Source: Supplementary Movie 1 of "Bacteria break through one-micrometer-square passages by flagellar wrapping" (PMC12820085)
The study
The authors examine how the bacterium Caballeronia insecticola, a gut symbiont of the bean bug Riptortus pedestris, behaves in very narrow spaces. They use dissected insect guts, microfluidic channels, simulations and mutants. In the host, a constricted region (CR), with a lumen about one micrometre wide and a few hundred micrometres long, lies in front of the symbiotic organ (M4 region of the midgut).

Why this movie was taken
It is the basic observation of the symbiont inside the host. Second instar nymphs were fed C. insecticola expressing GFP, and the symbiotic organs were dissected 2 hours after feeding and filmed by fluorescence microscopy. Single greyscale panel; bright signal is GFP in the bacteria. The M4 region lies to the right of the movie. The gut walls are not labelled. The printed clock runs from 00:00 to 04:59, apparently min:s. The methods give 0.2 s resolution for this type of imaging; the interval between movie frames is not stated. Scale bar 10 µm.

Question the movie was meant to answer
How do the bacterial cells behave and move, if at all, inside this narrow gut passage over time?

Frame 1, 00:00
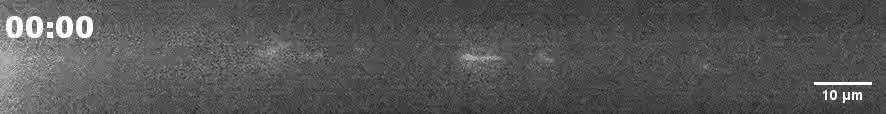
The bean bug's constricted region acts as a gate between the food-carrying midgut and the M4 crypts that house its symbiont. Its lumen is reported to be about as wide as one bacterium, or at most a few micrometres, and filled with mucus-like material (PMC13689054), so cells would be expected to travel nearly in single file. Earlier work showed that it excludes distantly related bacteria such as E. coli, and Caballeronia is thought to need flagellar motility to get through; this species can also wrap its flagella around its own body, which may help it push through tight or viscous spaces. The movie tests whether cells in this duct advance, reverse, stall or are simply carried by fluid or gut contraction.

Two hours after feeding, symbionts have already entered the duct. GFP marks a few separate cells or small groups strung along one axis toward M4, as expected if the unlabelled walls confine them. The brightest signal lies lengthwise and spans roughly 7 µm, long for a single rod, so it is probably cells end to end or one cell blurred by movement. Fainter, fuzzier patches are probably bacteria out of focus. The diffuse glow at the end away from M4 could come from bacteria gathered upstream or from tissue autofluorescence. One frame cannot show which cells are swimming, or in which direction.

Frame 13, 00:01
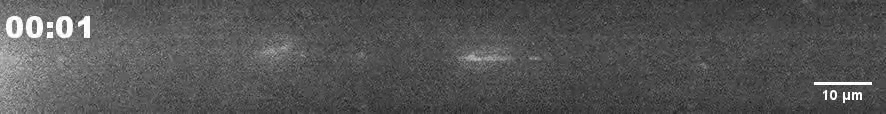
The symbionts are shifting by a few micrometres relative to one another within about a second, while the file as a whole does not advance. In the brightest group, the rear end stays put while the end facing M4 extends from about 7 to 9 µm. A separate short GFP signal appears briefly between this group and the cell ahead, and then the gap narrows as that leading cell ends up slightly farther from M4. Either a cell slid forward out of the group or one backed into it; the identities cannot be followed at this spacing.

The cell nearest M4 barely moves over the same second. Bulk flow or a contraction of the duct should carry neighbours together, so these unequal shifts suggest self-propulsion, though focus changes could contribute. The changing pattern also favours several cells end to end over one motion-blurred cell. Probably flagella are driving short back-and-forth movements here, but net progress toward M4 is not yet evident.

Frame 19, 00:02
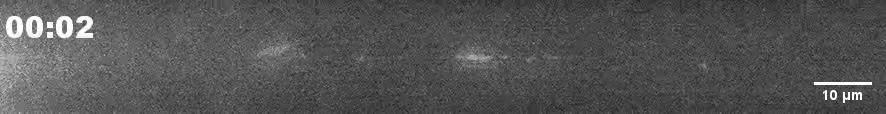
The symbiont group is loosening toward M4, with cells apparently leaving its front while the rear holds its place. Over about a second the compact group shortens from roughly 9 to 6 µm, and a broken row of two or three short GFP signals takes shape ahead of it. The foremost signal ends 2–3 µm closer to M4. This favours cells sliding out forward over a leading cell backing in, although swapped identities or focus changes remain possible.

The other bacteria, including the cell nearest M4, show no clear net movement, which again argues against fluid flow or contraction carrying the whole file. Probably each cell's own flagella drive it, with wall drag and the cells ahead limiting progress. If the leading signal is one cell, its net advance of a few µm/s is well below the tens of µm/s common for flagellated bacteria swimming in open liquid. Flagella are not visible here, so wrapping cannot be judged.

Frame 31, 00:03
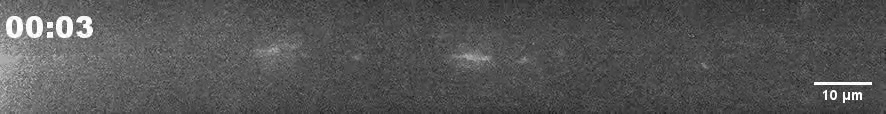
The symbionts ahead of the brightest group are not holding the ground they had gained toward M4. The broken row of GFP signals first closes up near the group, then becomes one short signal about 4 µm ahead of it. The clear front of the row ends about 4–5 µm farther from M4. A very faint spot remains ahead, so one cell may have left focus rather than backed up. The forward escape suggested last time is therefore better read as one phase of back-and-forth movement, not sustained progress.

The lone cell behind the group also slips about 1 µm away from M4, while the cell nearest M4 stays put. That mismatch does not fit the whole file being carried together, although weak local flow could contribute to the small slip. Probably some cells reverse flagellar rotation and back up, while others are stalled by wall drag or contact, but neither flagella nor walls are visible.

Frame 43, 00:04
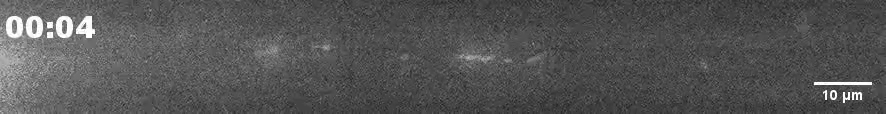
The rear symbiont cluster is now breaking up in the same way as the middle one, so loosening is not peculiar to one spot in the duct. A GFP signal draws out from the M4-facing side of this cluster and becomes a separate rod-sized body, its front about 5–6 µm closer to M4 within roughly a second, while the fuzzy remainder stays put. This is the clearest forward run so far, probably flagella-driven.

The lone cell between the clusters is gone from its old place, and a similar signal now lies about 9 µm closer to M4. Either it darted forward, or it left focus while another cell backed out of the middle group, since a faint signal briefly appeared just behind that group.

Ahead of the middle group, a clear, slightly tilted rod reappears close to last time's faint spot, so the retreat I described was probably at least partly focus loss. The cell nearest M4 remains stationary, again arguing against movement of the whole file by flow.

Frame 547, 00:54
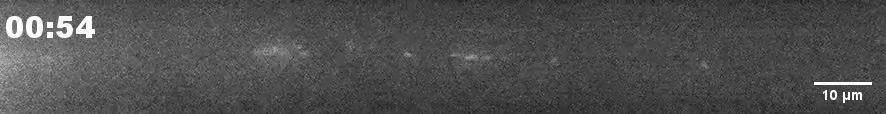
Over 50 s the symbionts gain almost no lasting ground, although single cells range widely. From about 00:10 to 00:31 one cell leaves the front of the middle group and covers about 43 µm toward M4 at roughly 2 µm/s, pausing and slipping back briefly on the way. It reaches the resting cell nearest M4, overlaps it around 00:28 and emerges about 7 µm ahead. By 00:34 signal is back beside the resting cell, then a cell sits about 6 µm behind it until 00:45. Either the mover passed its neighbour or the two swapped places; passing would mean the lumen is not strictly one cell wide there.

While that cell advanced, another backed up about 20 µm to the middle group (00:23–00:30, 2–3 µm/s). Opposite travel in one mucus-filled duct is hard to explain by flow and strongly supports self-propulsion, probably by reversing flagella. In the last few seconds a cell behind the middle group nudges 1–2 µm toward M4, then backs off about 4 µm without visibly turning.

The rear cluster spans about 9 µm again, so what I called breaking up was temporary loosening. The middle group and the cell nearest M4 keep their sites, perhaps held by narrowings, wall contact or adhesion; that cell may be stuck or non-motile.

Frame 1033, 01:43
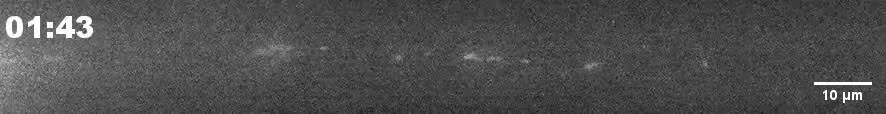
Symbionts now occupy more of the stretch between the middle group and the cell nearest M4, but the forward probes are being given back. From about 01:06 to 01:14 at least two cells travel as a loose convoy some 27 µm from the rear cluster to the middle group at 3–4 µm/s, past a cell that stays parked beside their path. By about 01:25 a cell ahead of the middle group sits some 15 µm beyond the 00:54 front, then backs up about 13 µm in 4–5 s. The foremost mobile signal ends about 6 µm closer to M4 than at 00:54, so any forward leakage is slow and reversible.

In the last few seconds, two cells in this stretch approach each other: the leading one backs up about 5–6 µm at a few µm/s while the one behind moves forward. They meet, become one brighter signal and stay together. Meanwhile, a signal just ahead of the middle group backs up about 3 µm, then separates into two short bodies, one joining the group.

Neighbours converging within a few micrometres again support independent, probably flagellar, propulsion. Such encounters may build the end-to-end clusters, although passage past a parked cell shows that blocking is not absolute. The cell nearest M4 still has not moved, so it is probably stuck or inactive.

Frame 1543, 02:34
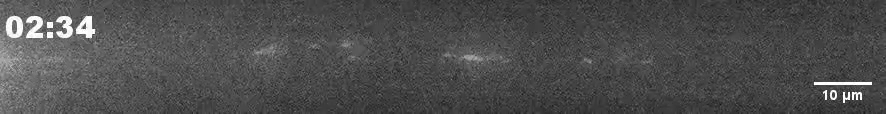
The cell nearest M4, resting since the start, has now left by backing up, so "stuck or inactive" was too strong. At about 01:54, after another cell runs some 17 µm toward it at about 3 µm/s and reaches it, two signals withdraw from the site within a second or so. One soon settles with a signal about 9–10 µm back. The other retreats in steps, about 15 µm by 02:34, merging on the way with that parked signal and then emerging behind it, by passing or swapping. Contact may have dislodged the resting cell or triggered reversal, but one case cannot show that. The leading signal is now about 10 µm farther back, weakening the forward leakage I suggested.

Elsewhere symbionts exchange places among clusters. Over the last four seconds, a faint cell ahead of the middle group runs about 8 µm toward M4, nears a parked cell, and signal then moves back about 10–12 µm to the group, at roughly 5 µm/s both ways. Meanwhile, another leaves a small cluster newly seen between the rear and middle groups, covers about 10 µm, and slows to a stop against the middle group, which lengthens from about 6 to 11 µm. Such opposed runs imply self-propulsion, probably by flagellar motors that reverse. One GFP signal drifts sideways off the axis, so it is probably outside this lumen.

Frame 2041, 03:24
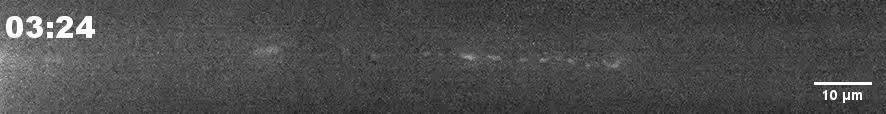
The symbionts are still shuttling between stopping points, and the leading edge has slipped back rather than advanced. The new cluster nearer M4 is built partly by retreat: the cell that once rested nearest M4 had backed into this site, another cell appeared just behind it at about 02:58, and around 03:12 the parked leading signal backed about 5 µm to join them. The cluster's front therefore lies about 4 µm short of the leading signal seen at 02:34. The rear and middle clusters keep their sites, while the small cluster between them has mostly dispersed.

Over the last four seconds, a cell leaves the front of the middle group and advances about 8 µm at roughly 2 µm/s. Meanwhile, a cell apparently backs out of the new cluster toward it. They meet, then resolve into a chain of short bodies bridging the two groups, so encounters need not build lasting clusters as I suggested. Behind the middle group, two nearby signals separate, one apparently joining the group and the other backing away.

Exchange in both directions supports independent flagellar propulsion with reversals. The persistent sites probably reflect local narrowing or adhesion, but the walls are not visible.

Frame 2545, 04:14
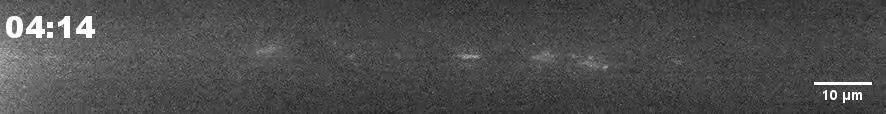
The symbionts keep shuttling between stopping points, but the leading position has now moved toward M4 in visible steps. At about 03:38 a cell slides 2–3 µm out of the front cluster within a second and comes to rest. About 14 s later, after another cell comes up against it, one of the two moves on a further 4 µm or so and parks. The leading signal ends 8–9 µm beyond the 03:24 front, about 5 µm short of where the cell nearest M4 first sat. This is stepwise progress rather than a cell merely returning to focus, although the two cells may have swapped roles.

The rear and middle clusters hold their sites, while the forward cells disperse and regroup into two clusters. Over the last four seconds, a cell behind the middle group advances about 5 µm at 2–3 µm/s, then stalls and fades. Farther ahead, GFP signal shifts a few micrometres from the first forward cluster to the second, while the leading cell stays put. These unequal movements again fit flagella-driven runs and stalls rather than shared flow.

Bodies in the forward clusters lie tilted or offset sideways by about 1 µm, so cells probably overlap there, in line with the earlier passing or swapping beside parked cells.

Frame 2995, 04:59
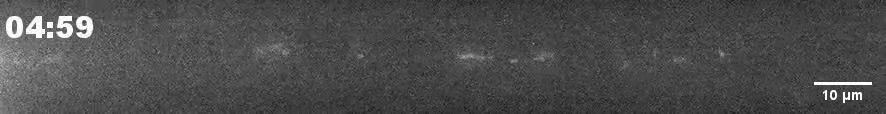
The symbionts end the movie spread farther toward M4, although most remain in the shuttling zone. From about 04:48 a cell moves out past the leading parked signal, which stays in place, so passing or swapping occurs again. It reaches about 5 µm ahead by 04:49–04:50, falls back about 3 µm, then runs out again by about 7 µm to a new leading position. Its final place is about 8 µm beyond the 04:14 front and about 3 µm past the site first held by the cell nearest M4. The second forward cluster has largely given way to spaced cells.

Progress is still reversible. In the last four seconds the leading cell slips back about 2 µm, and a body separates from the rear of the first forward cluster. Between the rear and middle clusters, one cell runs some 12 µm toward the middle group in about 1.5 s, close to 8 µm/s and the fastest run described here, while another leaves the rear cluster and moves several micrometres the same way. Later another apparently backs away, though identities blur there. The middle group's rear hardly moves.

Overall, independent, probably flagella-driven runs, reversals and stalls spread cells along the duct without coordinated advance. No cell is followed into M4, and flagellar wrapping remains untested here.

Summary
The bean bug's constricted region holds its symbionts in a very narrow, mucus-filled passage (PMC13689054). Two hours after feeding, GFP-marked Caballeronia are strung along the duct. Individual cells start, stop and reverse while the population barely advances. From 00:10 to 00:31 one cell travels about 43 µm toward M4 at about 2 µm/s and emerges ahead of the resting cell nearest M4, but signal then returns behind it; meanwhile another cell backs up about 20 µm. At about 01:06 a small convoy crosses from the rear to the middle cluster. At 01:54 an arriving cell reaches the resting leader, and two signals then back away, one of them by about 15 µm. The leading edge falls to about 14 µm behind its starting place by 03:24, steps forward again after 03:38, and ends only about 3 µm beyond it at 04:59. The rear and middle clusters keep their sites throughout. Flagellar motors that reverse probably drive the shuttling, while wall drag, contact or local narrowing probably stalls cells. Slow net spreading into M4 is unproven.

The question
The symbionts shuttle along the duct in independent runs of a few to about 40 µm, usually at 2–5 µm/s and occasionally near 8 µm/s, with reversals and long pauses, rather than streaming steadily toward M4. The movie answers this clearly for back-and-forth movement: around 00:23–00:30, 01:43, 01:54, 02:34 and 03:24, neighbours move in opposite directions or one moves while others stay put, which shared flow or contraction would not readily produce. It answers only partly for net progress, because the leading edge wanders, cells overlap and lose identity, and none is followed into M4. It does not show how the flagella act; the authors' companion movie of dye-labelled flagella in the midgut marks wrapping cells, but wrapping cannot be assigned to any run seen here.

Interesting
1. Clusters persist at the same two sites from 00:00 to 04:59 while cells join and leave them. Single cells also park for tens of seconds and then move off; one rests for almost two minutes. These could be narrowings, sticky patches or mucus. I am confident of the persistence, not the cause. Label the wall and mucus, and test whether non-motile cells or beads lodge at the same sites.

2. Meetings have several outcomes: a moving cell passes or swaps with a resting one (00:28), merges with its neighbour (01:43), or is followed at once by withdrawal of both (01:54). Contact could trigger reversal or dislodge a parked cell, or the timing could be chance. Confidence is low. Track cells in one-micrometre channels at low and high density, comparing wild type with mutants that cannot reverse or sense chemicals.

3. The leading edge wanders from about 7 µm ahead of its start (00:31) to about 14 µm behind (03:24) and ends about 3 µm ahead. Passage may resemble a random walk with little bias, making cell number and time important. Confidence is moderate for the lack of steady advance in this gut and period, low for the mechanism. Follow sparse, differently labelled cells for longer in three dimensions and measure drift toward M4.

